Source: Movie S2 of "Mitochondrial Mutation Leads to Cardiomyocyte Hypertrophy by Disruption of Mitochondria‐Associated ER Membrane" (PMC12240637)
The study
The authors reprogram skin fibroblasts from a patient with maternally inherited diabetes and deafness into induced pluripotent stem cells (iPSCs), turn these into cardiomyocytes in culture, and ask whether and how the mitochondrial DNA mutation m.3243A>G affects them. Three lines are compared: no mutation (WT), high mutation load (HM, about 80%), and a load lowered to about 30% with mito-TALENs (LM).

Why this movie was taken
It records the cultured HM cardiomyocytes, as one of three matching videos, one per line. It is a single panel of transmitted-light video of a dense cell layer, with black side bars; no fluorescent marker is described. Experiments generally used cells at day 30 of induction; the age here is not stated. No clock, frame interval or scale is given.

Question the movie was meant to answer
Do these cardiomyocytes beat spontaneously, and if so, how often, how strongly and where in the field?

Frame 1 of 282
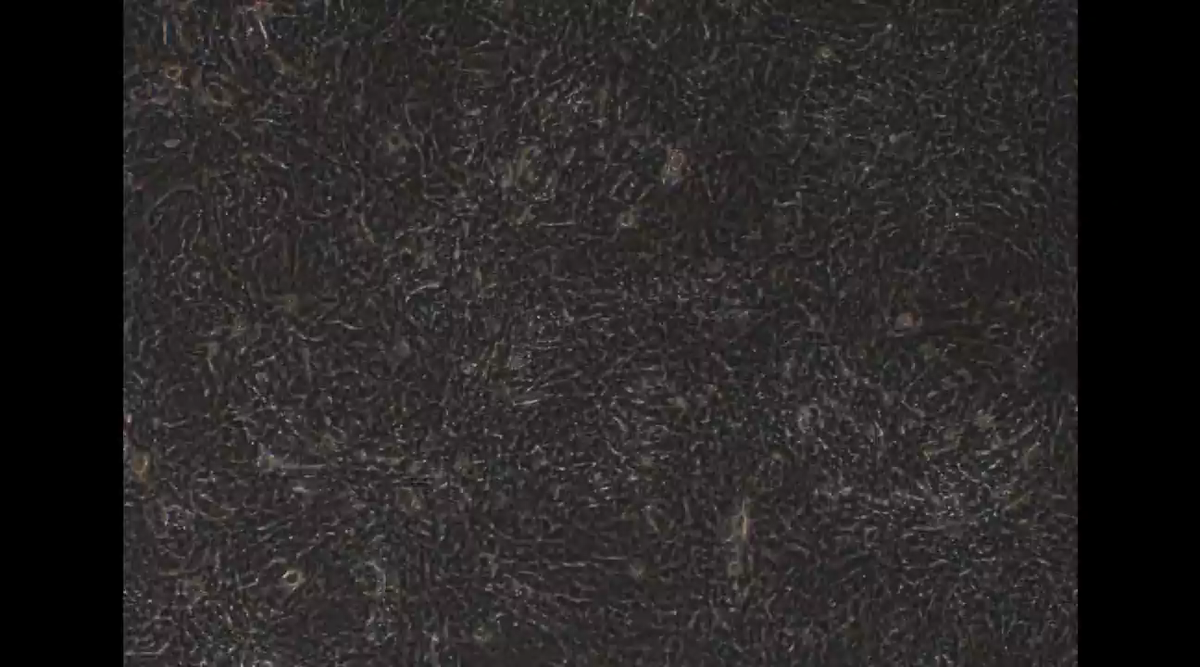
The cardiomyocytes form a confluent sheet with no obvious gaps, so neighbours could pull on one another and share electrical signals. Slender, refractile cell borders and processes run in locally parallel patches that change direction across the sheet, suggesting regional alignment without one common axis. A few rounded, refractile bodies are probably loosely attached or dying cells. Transmitted light alone cannot separate cardiomyocytes from any non-muscle cells among them.

In iPSC-derived cardiomyocytes generally, spontaneous membrane depolarisation opens calcium channels, calcium released from the sarcoplasmic reticulum activates the sarcomeres, and gap junctions pass the excitation on. Relaxation follows as calcium is pumped away. Both myosin cycling and calcium pumping consume ATP, supplied largely by mitochondria in mature heart muscle but less exclusively in immature cells like these.

The m.3243A>G mutation alters mitochondrial tRNA-Leu(UUR), and at about 80% load it could impair translation of respiratory-chain subunits and limit that ATP; altered calcium handling or differentiation could also change beating. The movie tests whether the sheet still beats, and how regularly, strongly and widely. One frame cannot show whether the cells are contracted, relaxed or quiescent, so this arrangement serves as the reference for later displacement.

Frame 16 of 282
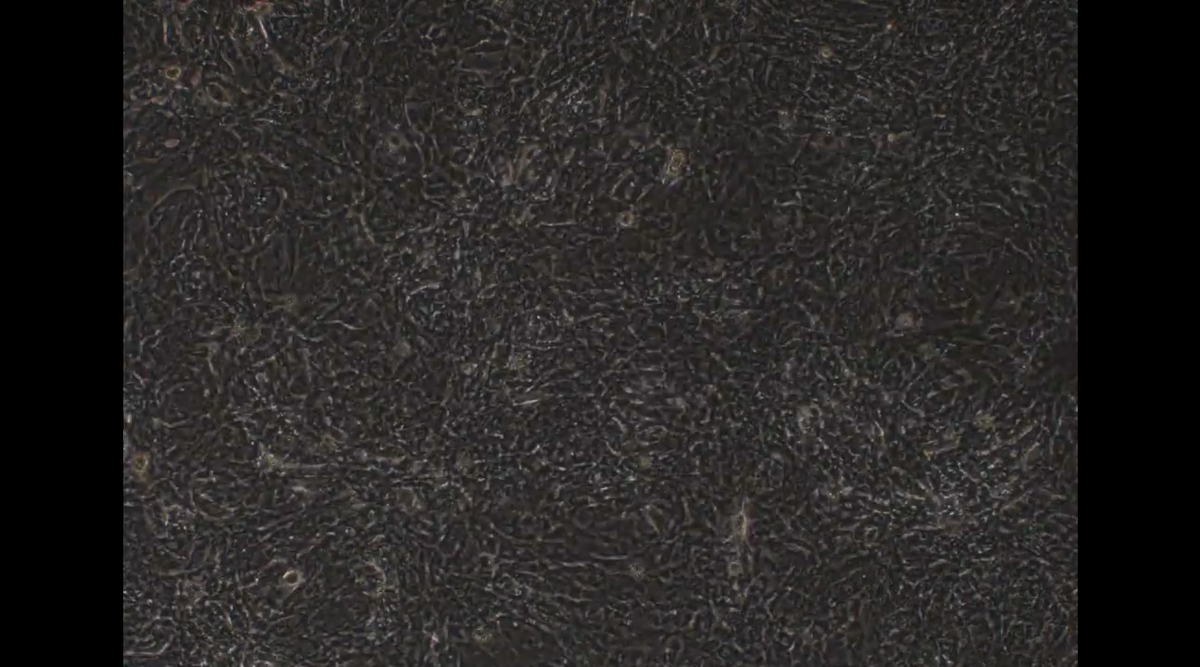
The cardiomyocytes contract: the first beat rises during this interval and is close to its peak at frame 16. After an initial stretch in which the video hardly updates, borders on opposite sides of two foci are drawn inward from about frames 11 to 15. One focus lies next to the upright spindle-shaped cell, the other in the dense refractile patch on that cell's far side. Opposed pulls meeting at a point are what shortening sarcomeres would give, whereas compression would sharpen texture without a shared direction.

The pull is small. The most mobile borders shift by about 0.1% of the field's width, and the tissue across each focus shortens by roughly 1 to 2%, probably because the cells grip a stiff dish and brace one another. The rounded body lower in the left part of the sheet hardly moves, so force is uneven. No stimulation is described, so the beat is probably spontaneous, with depolarisation releasing calcium that lets myosin pull. The central focus moves a few frames before the far one, which suggests that excitation or its mechanical effect spreads across the sheet.

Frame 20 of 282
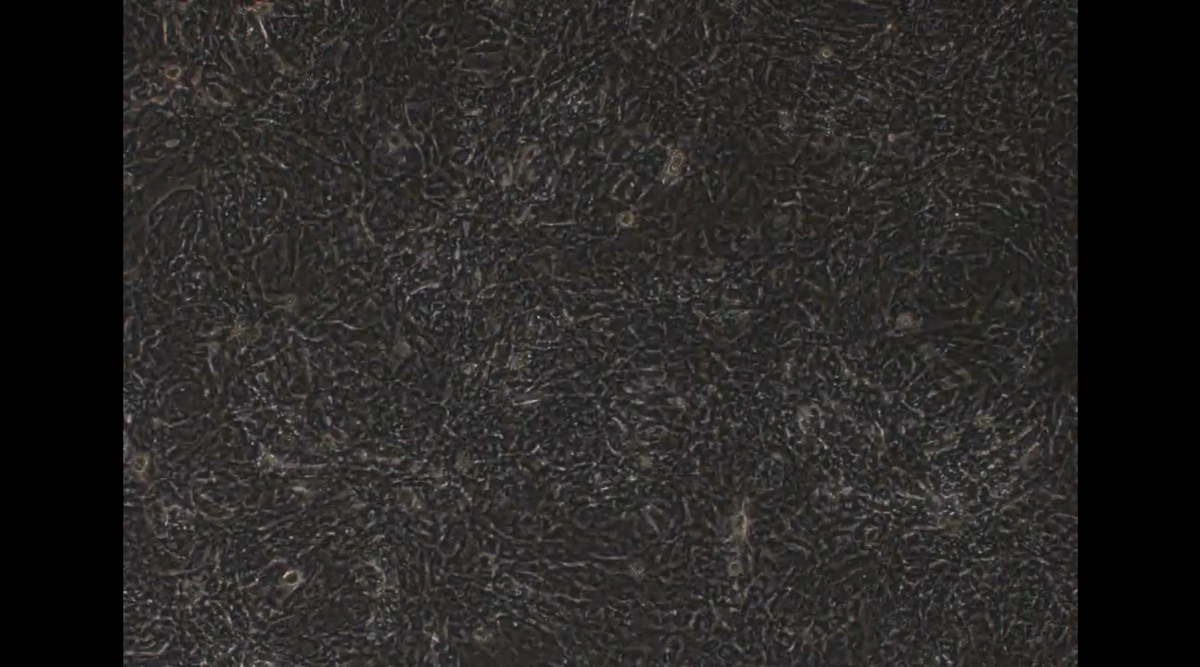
The cardiomyocyte sheet is at the top of its first beat and the central cells are starting to relax. Borders beside the central focus, next to the upright spindle-shaped cell, have already recoiled by about two-fifths of their inward pull. The dense refractile patch on the far side of that cell holds its shortened position. The interval therefore contains opposite phases: release in the cells that contracted first and continued contraction in those that followed.

Relaxation of the central cells implies that calcium is falling and cross-bridges are letting go, with pumping back into the sarcoplasmic reticulum as the usual route. The lag in the far patch fits its later start, although its cells could also clear calcium more slowly. Neither calcium nor ATP is reported here, so no step can be tied to the mutation.

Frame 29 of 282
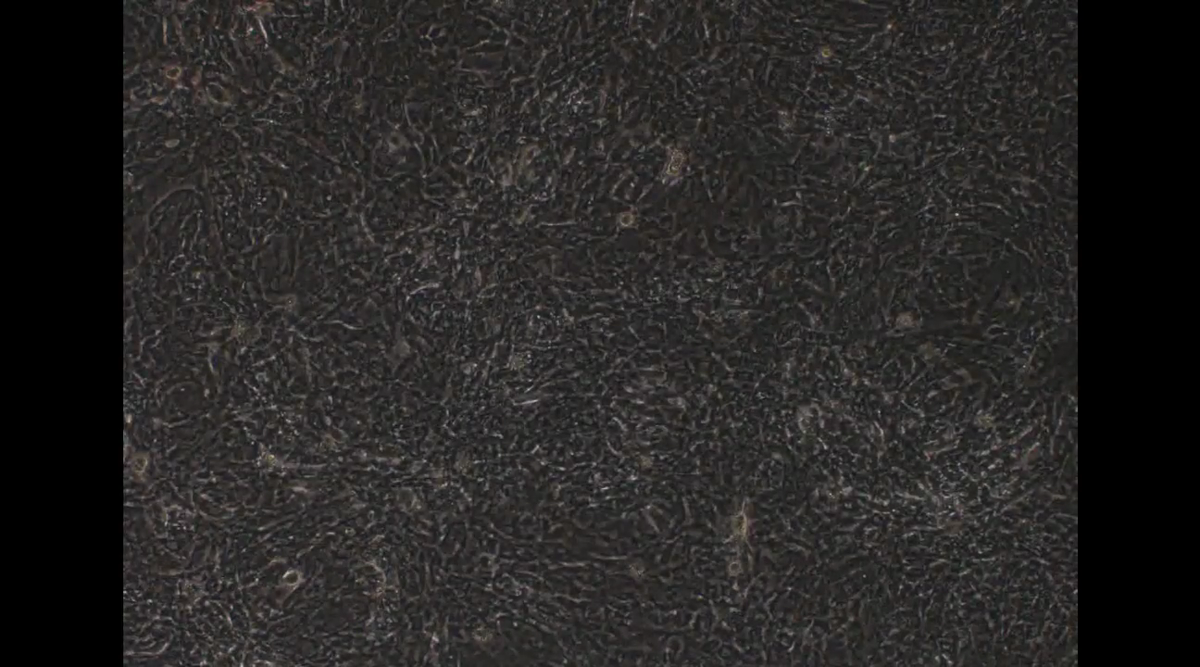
The cardiomyocytes relax from their first beat. Borders on both sides of the central focus and of the dense refractile patch move apart again, opposite to the earlier inward pull, and only a small part of the shortening is left by frame 29. The far patch now does most of its recoil, after the central cells began theirs.

Half-maximal contraction in this beat lasts about 12 frames, or 0.4 to 0.5 seconds if playback is real time at 25 to 30 frames per second. The sheet returns toward its starting positions, so calcium removal is adequate to release most of the tension within the beat. That argues against a sustained contracture, but it does not measure how much ATP the pumps have in reserve.

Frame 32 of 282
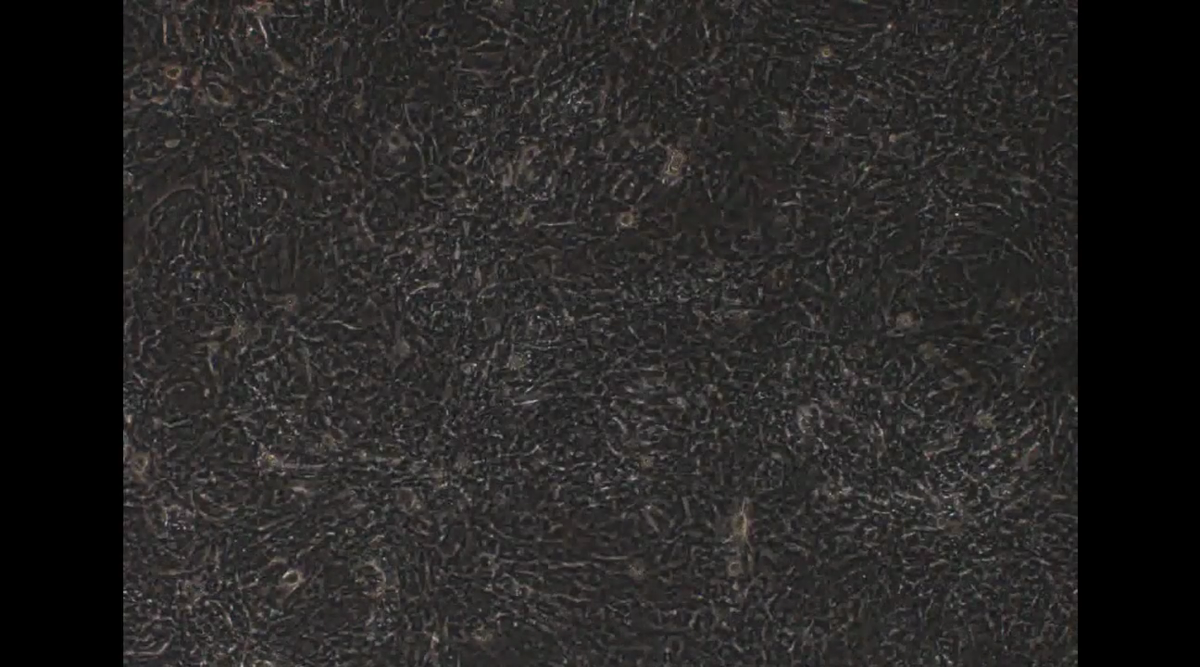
The cardiomyocyte sheet completes the last part of its recoil and comes to mechanical rest. Borders around the two contracting foci move a little further outward, by about a quarter of the full excursion at the dense refractile patch and less at the central focus. After this the cells are back close to their starting arrangement.

The final release is small, and compression may shift it by a few frames, so its speed is not a reliable guide to calcium clearance. Reaching the starting arrangement matters more: the cells have passed through contraction and relaxation and entered diastole, with few cross-bridges presumably still cycling.

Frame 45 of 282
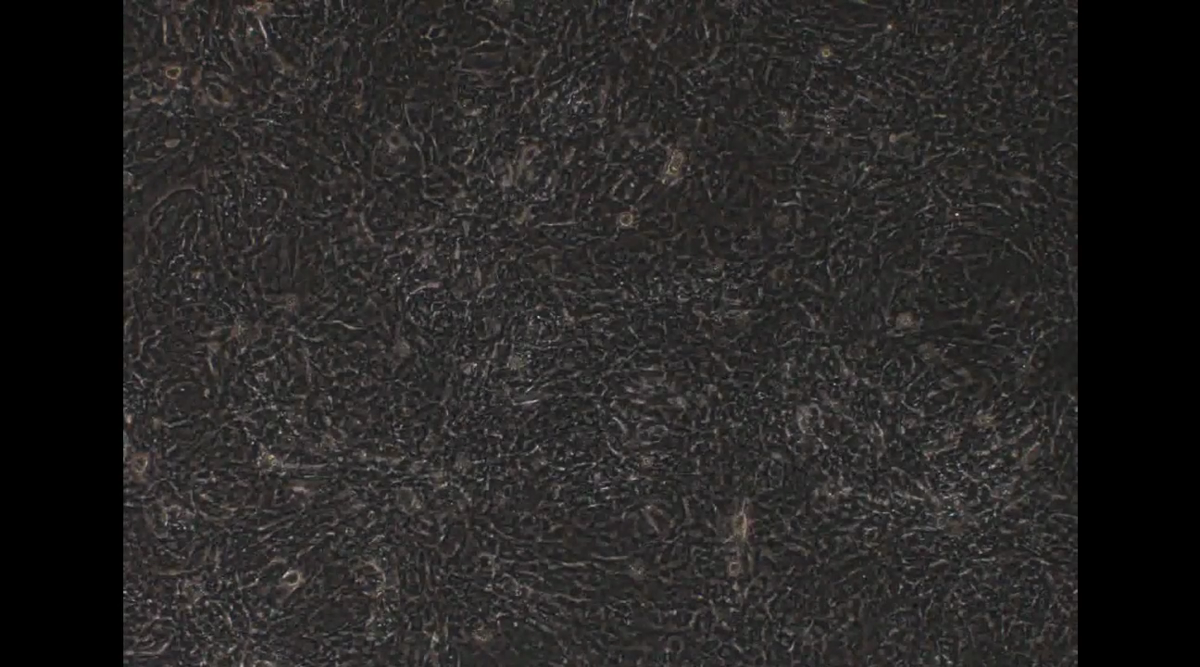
The cardiomyocytes are in diastole. Borders around both contracting foci keep their spacing across these 13 frames apart from a trace of residual recoil, and no new pull begins. Texture changes in place, as compression would do.

This pause follows a clear contraction and relaxation, so it is rest between beats rather than evidence of quiescence. At ordinary video rate it covers about half a second. Pacemaker-like cells would be drifting back toward threshold during it, but transmitted light cannot show that, and the pause alone does not implicate the mutation.

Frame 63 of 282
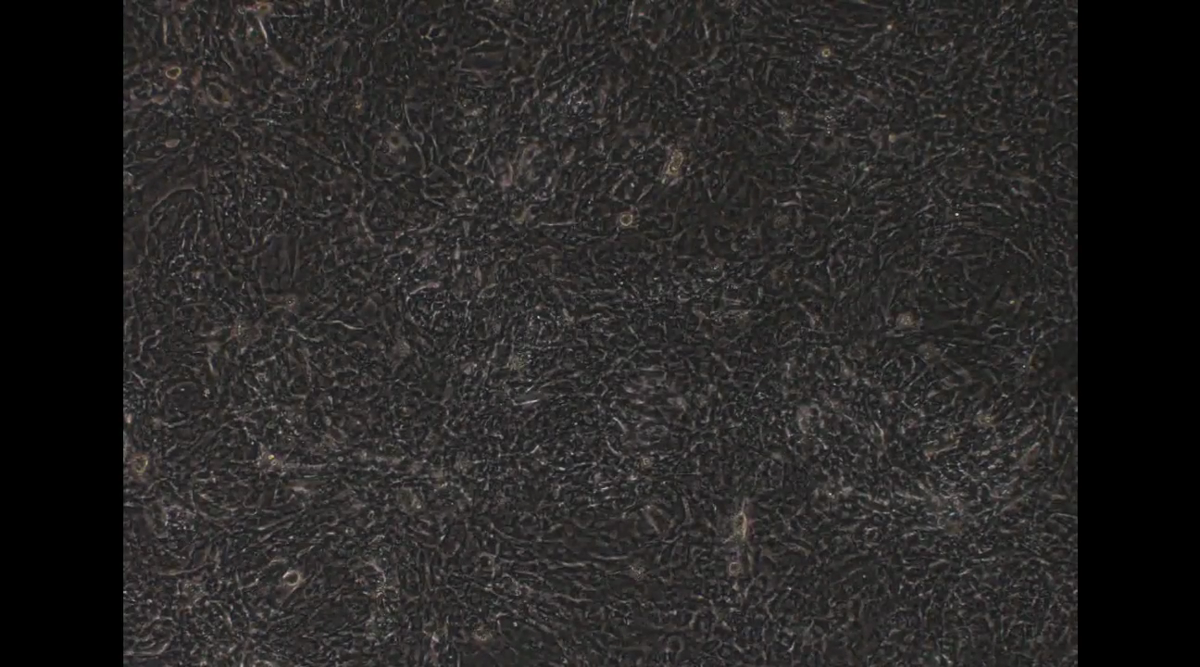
The cardiomyocytes beat a second time. Borders begin to be drawn toward the central focus at about frame 49, the pull peaks near frame 57, and the sheet is about half relaxed by frame 63. The dense refractile patch beyond the spindle-shaped cell again follows by a few frames and is still partly shortened at the end.

The same patches move in the same directions as in the first beat, with nearly the same excursion, so one sheet-wide rhythm is recruiting a fixed arrangement of stronger and weaker areas. The two peaks are about 40 frames apart, 1.3 to 1.6 seconds at 25 to 30 frames per second, for a rate near 40 per minute. That rate describes pacemaker firing in this culture and cannot by itself be linked to mutation load.

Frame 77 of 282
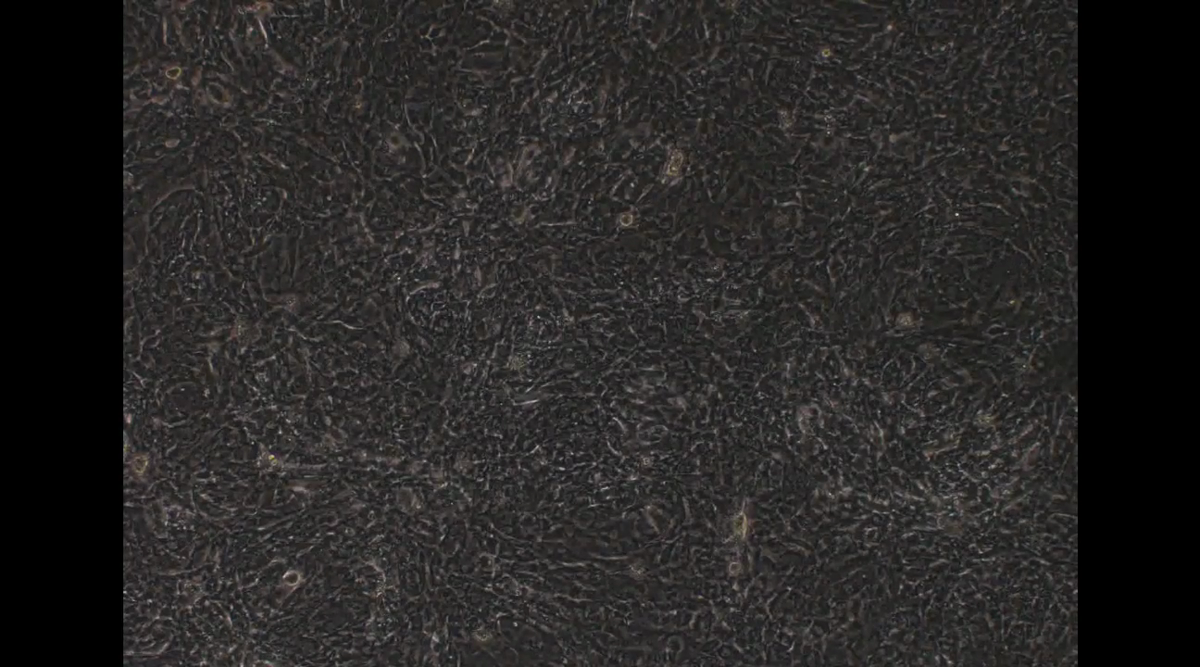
The cardiomyocytes finish relaxing from their second beat and then rest. The central focus has little left to release, while borders on both sides of the dense refractile patch spread apart through the first few frames, so that patch again relaxes later. By frame 77 both areas are back at their resting positions.

The repeated order suggests a real delay between regions, from conduction or from differences in how fast each region generates and releases force. Complete recoil after two beats also argues against tension building up from poor calcium removal, at least at this rate.

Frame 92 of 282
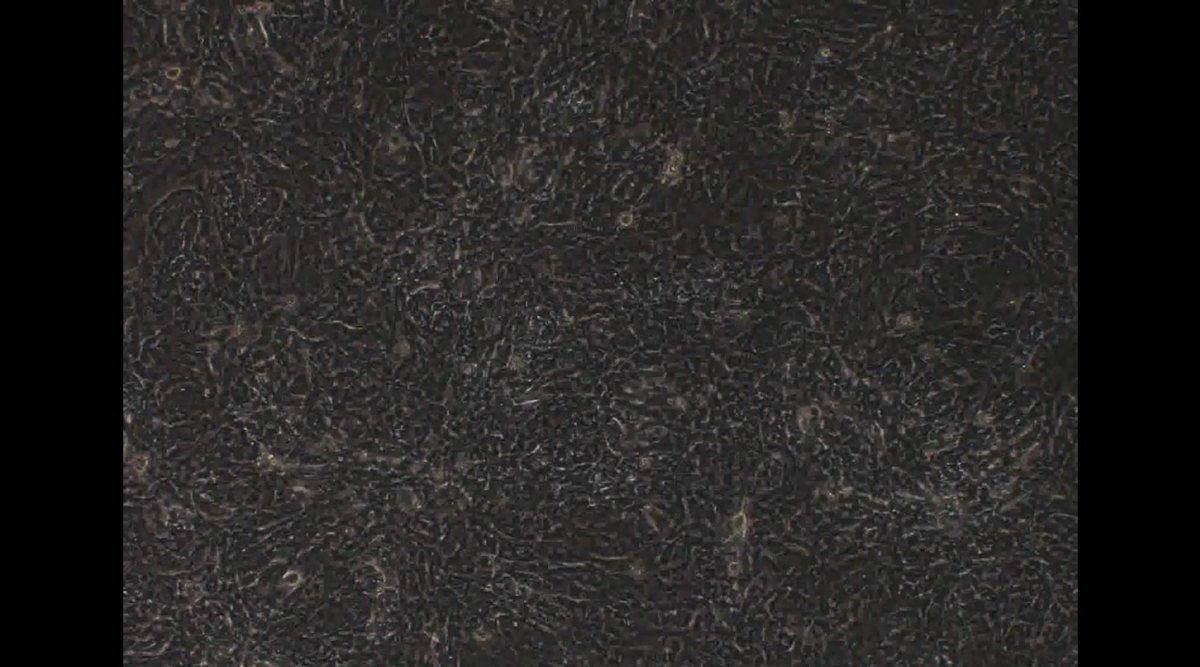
The cardiomyocytes rest until about frame 86 and then contract a third time, nearing their peak at frame 92. Borders converge again on the central focus and on the dense refractile patch. The rounded body mid-sheet and the upright spindle-shaped cell are carried along slightly, at about a fifth of the largest excursion, while the rounded body lower in the left part of the sheet stays still.

Movement of these bodies together with the sheet suggests passive coupling through contacts or shared substrate rather than separate twitches. The onset comes about 40 frames after the previous one, so firing is regular so far. Coordinated contraction over several patches fits electrical coupling between the cardiomyocytes, although stretch from neighbours could also help spread the motion.

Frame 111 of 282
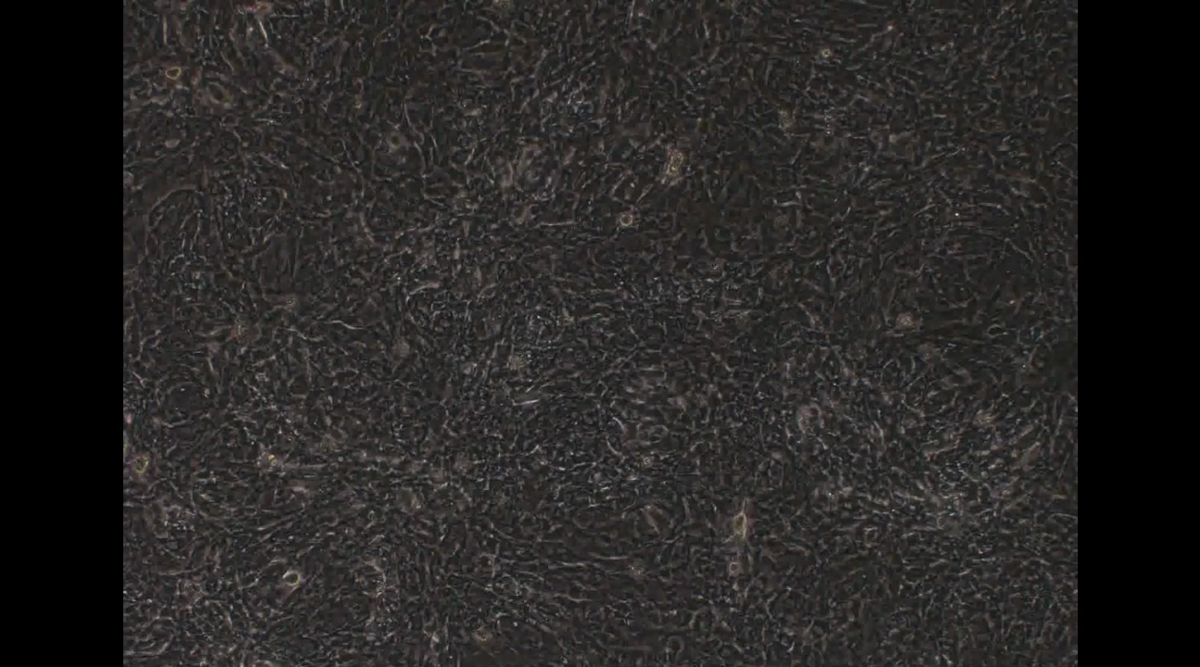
The cardiomyocytes hold their third contraction for a few frames, relax from about frame 98, and are at rest again by frame 111. Borders retrace their inward pull almost exactly in reverse at both foci. The upright spindle-shaped cell moves back by a small amount in the same direction as its neighbours, so it is carried by the sheet and need not be twitching itself.

Half-maximal contraction again lasts about 12 frames, close to a third of the cycle. Full recoil shows that the contractile machinery lets go between beats, so neither contracture nor acute energy failure is visible. A milder ATP shortfall or altered calcium signal could still be present without stopping the beat.

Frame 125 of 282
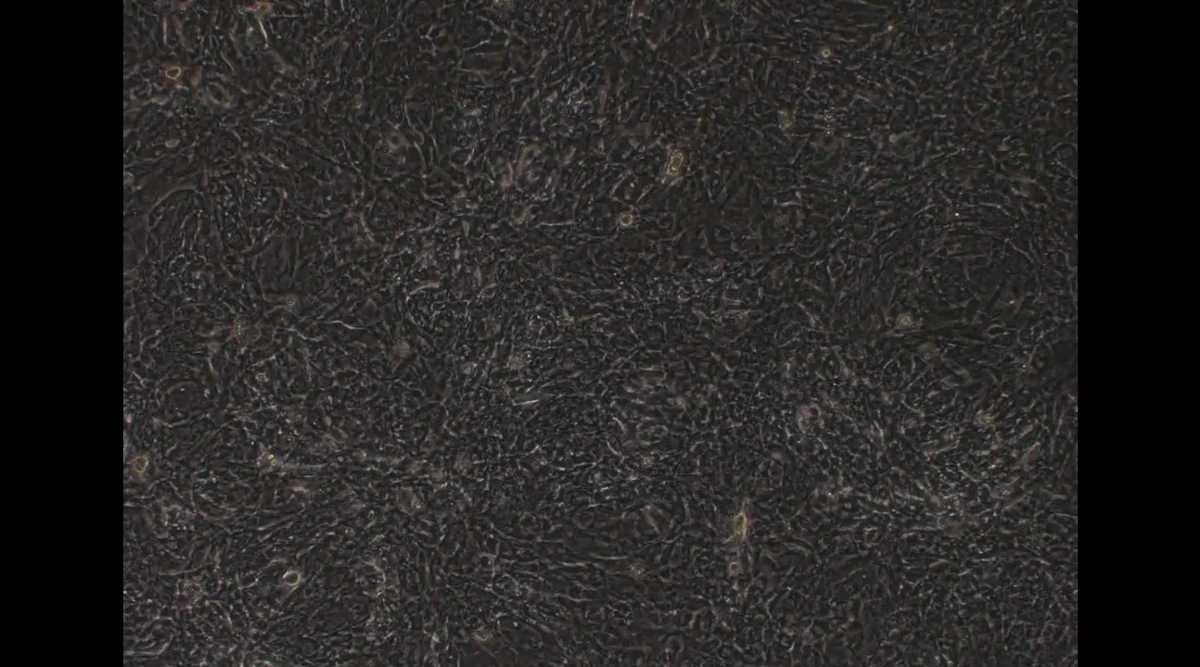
The cardiomyocytes are in diastole after their third beat. Borders at both contracting foci, the long process in the left part of the sheet and the upright spindle-shaped cell keep their spacing, while texture sharpens in place.

The pause is the expected gap in a rhythm that has repeated about every 38 to 40 frames. Three beats have used the same foci and returned to the same rest arrangement, so pacemaker drive and coupling appear stable in this field. The rest carries no separate information about the mutation.

